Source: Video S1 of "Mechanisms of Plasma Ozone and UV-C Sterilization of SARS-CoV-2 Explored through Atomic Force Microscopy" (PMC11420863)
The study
The authors treat SARS-CoV-2 with UV-C light or ozone gas and use atomic force microscopy (AFM) in liquid to examine particle shape, height and roughness, and force measurements to examine binding to Vero E6 cells. For safety, virus for AFM was first inactivated chemically with beta-propiolactone.

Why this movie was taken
It is part of checking the inactivated virus as starting material. It shows a SARS-CoV-2 particle on mica by high-speed AFM; no UV-C or ozone treatment is mentioned for it. Virus was held on mica using nickel ions in buffer. There is no fluorescent marker: the single-panel image is made by a scanning tip, and the colour scale is not stated but is presumably height (brighter is higher). Printed clock 0.00 to 27.54 s, 55 frames, about 0.51 s apart. Scale bar 50 nm.

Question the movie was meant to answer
What are the shape and surface of a chemically inactivated particle like, and does either change over about half a minute?

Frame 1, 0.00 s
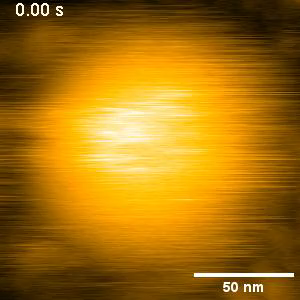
A single SARS-CoV-2 virion sits on mica, probably held by nickel ions bridging the negatively charged mineral and the viral surface; in other work, the virus did not adsorb to uncoated mica (PMC8178396), so some such bridge seems needed. The virion is known as a lipid envelope roughly 90-110 nm across, stiffened from inside by M protein and by nucleocapsid protein packed with the RNA genome. Its prefusion spikes, about 20 nm tall, swivel on three stalk hinges (PMC7665311), which helps them find ACE2 on a host cell. Beta-propiolactone alkylates nucleic acid and some protein side chains, so this particle should be unable to replicate, yet treated virions stay roughly spherical by cryo-EM, averaging 108 nm (PMC7557167). Their spikes are less well kept: about half to three-quarters were thin postfusion forms (PMC8640741, PMC7557167), in which the receptor-binding S1 is lost, though purification may share the blame. The movie asks whether the shell stays intact and steady, giving a sound baseline for the UV-C and ozone tests.

At the start the virion is a rounded dome, about 100 nm wide with some tip broadening, falling away on all sides to the mica. That argues for a closed particle rather than a collapsed or burst one. Its summit, if brighter means higher, is uneven and sits off-centre. Spikes or other surface proteins may cause this roughness, but no individual spike is resolved: the streaks follow the scan lines, so they could be mobile proteins moving under the tip or simply feedback noise. One frame cannot show whether the shape is stable.

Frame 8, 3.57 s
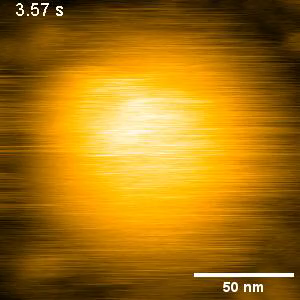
The virion holds its shape and its grip on the mica through seven more scans. Its outline stays within about 3 nm of its starting width and keeps its place beside faint low patches on the surrounding mica, which may be adsorbed protein. The particle therefore neither slides nor spreads, and shows no sign of deflating under repeated scanning. That fits an envelope still supported by M protein and packed nucleocapsid after beta-propiolactone, though an unchanging outline cannot by itself rule out small leaks.

The crown widens, narrows and rearranges from one scan to the next without a trend, so the broader summit now is not swelling. Any surviving prefusion spikes swivelling on their stalks could contribute, since such motion should be much faster than a half-second scan; in other AFM work, SARS-CoV-2 also looked blurred and bald, which was put down to spike mobility or to spikes lost on adsorption (PMC8178396). Slight rocking of the particle, tip-induced bending of surface proteins or feedback noise would look similar, and no landmark persists clearly enough to choose between them.

The flanks vary too. The flank opposite the sharper edge is heavily streaked, as where a tip descends poorly, and the sharper flank bulges outward by about 7 nm over part of this scan, with an abrupt limit along the scan lines. A flexible protein or a momentary tip error could do this.

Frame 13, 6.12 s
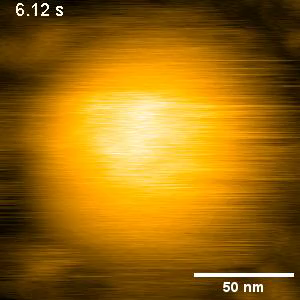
The virion stays closed and anchored through five more scans, keeping its place beside the faint patches on the mica. Its outline does narrow once: between 4.08 and 4.59 s it loses about 5 nm, nearly all from the streaked flank opposite the sharper edge, and then holds steady. The streaks there thin at about the same time, and the summit remains as bright relative to the mica as before. A deflating envelope should sink or draw in on all sides, so the tip probably began to follow that steep descent better. The envelope therefore still shows no sign of collapse after about 6 s of scanning.

The crown becomes smaller at the same step, but then widens, narrows and changes its border between scans, and it has partly recovered now. What persists is its position: the highest region stays on the same side of the particle's centre, so the virion is not visibly rolling. This lasting asymmetry could be real, such as an uneven envelope or a cluster of surface proteins. However, poor tracking of the streaked flank would also push the apparent summit toward the sharper edge, so the lopsidedness may be partly instrumental.

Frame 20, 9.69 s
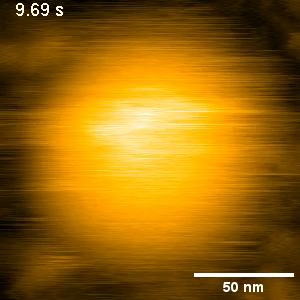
The virion remains intact and anchored through seven more scans, now close to 10 s of scanning. Its outline is still about 100 nm wide, and its crown stays on the same side of centre. The crown is smaller now than at 6.12 s, but it was similarly small at 6.63 s and broad again at 7.14 s, so this is not progressive deflation.

The virion's sharper flank again appears to bulge outward briefly, by about 5 nm at 6.63 s and 8 nm at 9.18 s, as it did at 3.57 s. Each bulge begins abruptly along scan lines and spans up to about a quarter of a scan, roughly 0.1 s, and the flank looks smooth again in the next scan. A particle rocking on its nickel-mediated attachments and springing back could do this, as could surface proteins pushed aside by the tip. A momentary feedback jump or material picked up by the tip is at least as likely, because the breaks follow the scan lines. Either way, the virion keeps no lasting deformation.

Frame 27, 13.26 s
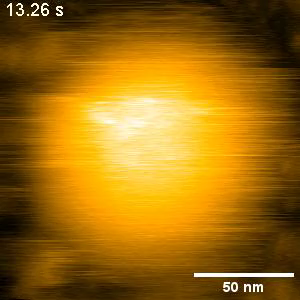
The virion stays closed and anchored past 13 s of scanning, with its rounded outline still about 100 nm wide beside the same patches on the mica. Its crown is broader than at 9.69 s but was almost as broad at 12.75 s and small at 12.24 s, so it is still fluctuating rather than swelling.

The sharper flank again appears to bulge outward in this scan, for roughly 0.1 s and with abrupt limits along the scan lines. A weaker outward step appears near the same level at 11.22 s. Recurrence there slightly favours a local cause, such as a yielding patch of envelope, a flexible protein or rocking about the attachments, over random debris. A tip repeatedly mistracking this steep slope would also recur there.

Beside the bulge, the crown's edge carries a short oblique ridge crossing many scan lines. It could be clustered surface protein, perhaps spikes, but a ridge seen in one scan cannot be identified, and the same disturbance may have shaped it.

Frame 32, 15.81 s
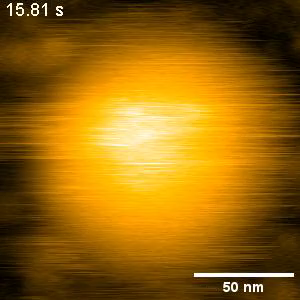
The virion stays closed, anchored and about 100 nm wide through five more scans, so nearly 16 s of scanning have not visibly deflated it. Its sharper flank is disturbed again: it bulges by 8-9 nm at 14.28 s, the largest such bulge so far, and looks smoother beside that level in the next scan. By 15.30 s the disturbance lies lower on the flank. These shifting levels weaken the idea of one yielding patch of envelope at a fixed place.

The crown's point toward the same flank also moves, by roughly 10 nm along the flank between 13.77 and 15.30 s. The oblique ridge has not kept its form, so it gives no evidence of a fixed spike cluster.

The opposite flank does not clearly draw in when this one reaches out, which weakens the idea that the whole particle rocks sideways. A flexible surface protein swept by the tip remains possible. However, at 15.30 and 15.81 s the streaks run past the virion onto the mica and stop abruptly between scan lines, which favours poor tip tracking or loosely held material over a bulging envelope.

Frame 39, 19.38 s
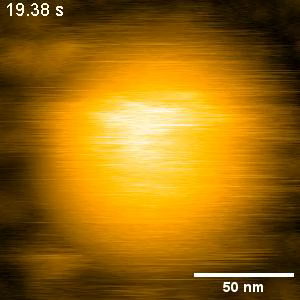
The virion stays closed and anchored past 19 s of scanning, still about 100 nm wide. The patches on the mica have moved about 5 nm across the field in these seven scans, and the virion's sharper flank has gone with them, although its far flank, where the tip tracks poorly, lags. Slow stage drift explains this better than a sliding particle.

The sharper flank has not worsened: streaks running onto the mica weaken at 16.32 s, return at 17.34 s and are mostly gone now. It bulges by about 5 nm at 17.85 s, lower along the flank than at 14.28 s, and recovers in the next scan. This reversibility argues against a growing tear or envelope material steadily leaking out. It suits intermittent tip mistracking, or perhaps a tethered surface protein that the tip catches on some passes.

The crown spreads toward both flanks at once at 17.34 s and again now, then tapers. A virion rocking sideways should shift its crown one way, so this weakens rocking further. Upright or clustered spikes could briefly raise that band, but so could a momentary feedback error. The crown was narrower at 18.36 s, so its present breadth is again fluctuation rather than swelling.

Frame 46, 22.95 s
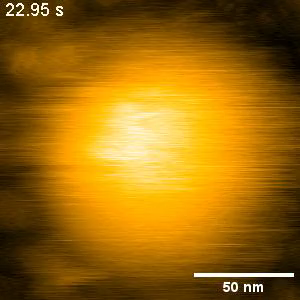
The virion stays closed and anchored to nearly 23 s of scanning, its outline still about 100 nm wide. The mica patches move only about 1-2 nm in this interval, but together with earlier drift they have now travelled about 12 nm across the field since the start. The virion's sharper flank has travelled with them, which fits slow stage drift.

The crown's point toward the sharper flank moves along the particle by roughly 13-16 nm, mostly between 19.38 and 21.42 s. It is indistinct at 21.93 s, is back at the 21.42 s level by 22.44 s, and lies a few nanometres farther along now. This looks ordered, and a laterally mobile spike cluster or slight rolling could carry the crown along. But the point has jumped just as far before, by about 13 nm between 7.14 and 7.65 s and again between 13.26 and 15.30 s, so a few independent scan-to-scan fluctuations could produce the same path.

The crown's opposite extension, back at 21.42 s, is now gone; the rest of the crown varies from scan to scan, so its narrower shape gives no evidence of deflation.

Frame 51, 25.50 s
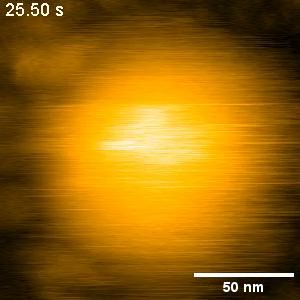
The virion stays closed and anchored past 25 s of scanning, its outline still about 100 nm wide. It moves with the mica patches by only a few nanometres, which again looks like stage drift.

The crown's travel does not continue. Its point toward the sharper flank stays near mid-height until 23.97 s, jumps back by about 7 nm at 24.48 s, then returns by 24.99 s and remains there now. Steady rolling or a spike cluster drifting one way is therefore unlikely. Small rocking, or a tethered surface protein caught differently on each pass, could still move the crown back and forth. Tip or feedback error also fits, especially as the crown's upper border now ends abruptly along scan lines.

The crown is about a third smaller than at 22.95 s, part of a gradual decline since the opening scans, and the apparent outline is 3-4 nm narrower. A slight loss of height is possible, but the mica has darkened by a similar amount since the start, so the summit stands as bright above it as before. A slow shift in image levelling as the field drifts explains this at least as well as deflation.

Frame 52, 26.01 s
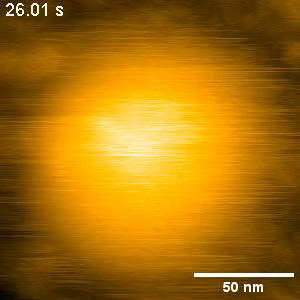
The virion stays closed and anchored, but its whole surroundings have jumped. Since the last scan, mica patches have shifted by about 9 nm, opposite to the slow drift that had carried them about 12 nm across the field, and a patch seen on the far side early in the movie has come back into view. The scanned area has therefore been displaced, probably by recentring, which suits a correction of accumulated drift. The field's return also tests the attachment: patches on both sides lie within about 2 nm of their early positions relative to the virion. The particle's apparent centre had moved only about half as far as the patches, both during the drift and in this jump, so that mismatch is more likely poor tracking of its far flank than sliding. The grip, probably through nickel ions, is holding.

The mica now reads much brighter while the summit does not, so the image levelling changed with the jump, and the slightly broader crown and wider outline cannot be read as swelling. The crown's point toward the sharper flank sits about 6 nm back along the particle, much as at 24.48 s. The field's own displacement makes this weak evidence for surface motion.

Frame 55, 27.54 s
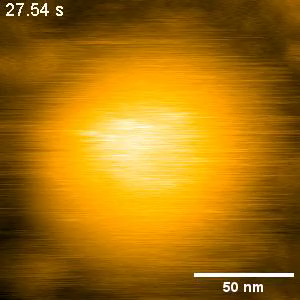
The virion ends the movie closed and anchored, its rounded outline still about 100 nm wide. It has kept its place beside the mica patches since the jump at 26.01 s, which supports a displaced scan area rather than a particle that lost its grip. The crown has regained much of the size it had lost by 25.50 s. The whole field also reads brighter, so this is not proof, but it is not what a steadily deflating virion should do. The mica beside its lower flank reads darker at 26.52 s and has partly recovered now, while the flank does not draw in.

The crown's point toward the sharper flank moves along the particle by roughly 8-9 nm by 27.03 s, then returns now. Such a quick reversal again argues against steady rolling, but leaves flexible surface protein, slight rocking and tip error unresolved.

Over half a minute, then, this beta-propiolactone-treated particle keeps its overall shape while its apparent surface fluctuates, with no detail of the crown carried over from one scan to the next. That is consistent with an envelope still supported from within, but the movie identifies no spikes and cannot test receptor binding or infectivity.

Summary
A SARS-CoV-2 virion is, from other work, a lipid envelope about 90-110 nm across, stiffened by M protein and RNA-packed nucleocapsid and carrying hinged spikes that bind ACE2. Beta-propiolactone should block replication by alkylating the genome without necessarily breaking this shell, but about half to three-quarters of the spikes on treated virions were postfusion (PMC8640741, PMC7557167). Here one treated virion, probably held to mica by nickel ions, stayed a rounded dome about 100 nm wide from 0.00 to 27.54 s, with no visible rupture or collapse. The mica patches drifted about 12 nm across the field by 25.50 s, then jumped back about 9 nm at 26.01 s. The virion then lay within about 2 nm of its early place beside them, so its attachment held.

The apparent outline narrowed by about 5 nm at 4.59 s, mostly on the poorly tracked flank, and a few nanometres more by 25.50 s; the crown shrank too, then largely recovered. Scan to scan, the crown fluctuated and the sharper flank bulged briefly by 5-9 nm at several levels, most at 14.28 s. The crown's point wandered by up to about 13 nm between scans. Flexible surface protein, slight rocking and tip error all remain possible.

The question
The movie answers partly. On shape, it is fairly clear: the particle is a closed-looking, rounded dome, and its outline is much the same at 0.00, 9.69, 15.81, 25.50 and 27.54 s. The summit stays as bright relative to the mica up to 25.50 s, which argues against steady height loss. But brightness is only presumably height, has no scale, and shifts with image levelling at 26.01 s, so a small loss cannot be excluded. On surface, the answer is weak: the crown is uneven, but its scan-to-scan changes leave no trace in the next scan, and brightness varies about five times more across scan lines than along them. Motion faster than half a second and line noise would both look like this. No spike is resolved. One particle, with no untreated control, cannot show what inactivation changed or what is typical.

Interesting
First, the crown sits off-centre in every scan, on average about 4-5 nm toward the sharper flank and 7 nm along the other axis. The paper's companion movie shows a similar offset toward the sharper flank, and streaks on the same far flank, so that part is probably instrumental. The offset along the other axis differs between the two movies, so it could be an uneven envelope, clustered surface proteins or a tilted seat; confidence is low to moderate. Rotating the scan direction and comparing trace with retrace would test this; cryo-electron tomography could check particle asymmetry.

Second, the crown's point moves 13-16 nm between 19.38 and 22.95 s. Mobile spikes or rocking could do this, but its positions over the whole movie are close to random from scan to scan, so confidence is low. Faster scanning of a small area, at several tip forces, with and without antibodies to prefusion or postfusion spike, would help separate them.

Third, faint low patches lie on the mica around the virion and drift with the surface. The authors describe fragments on the mica in their images; these patches could be such fragments, serum protein or material shed during inactivation or purification. Their presence is fairly certain, their identity unknown. Imaging virus-free buffer and mock-purified medium, then adding anti-spike or anti-nucleocapsid antibodies, would test this.

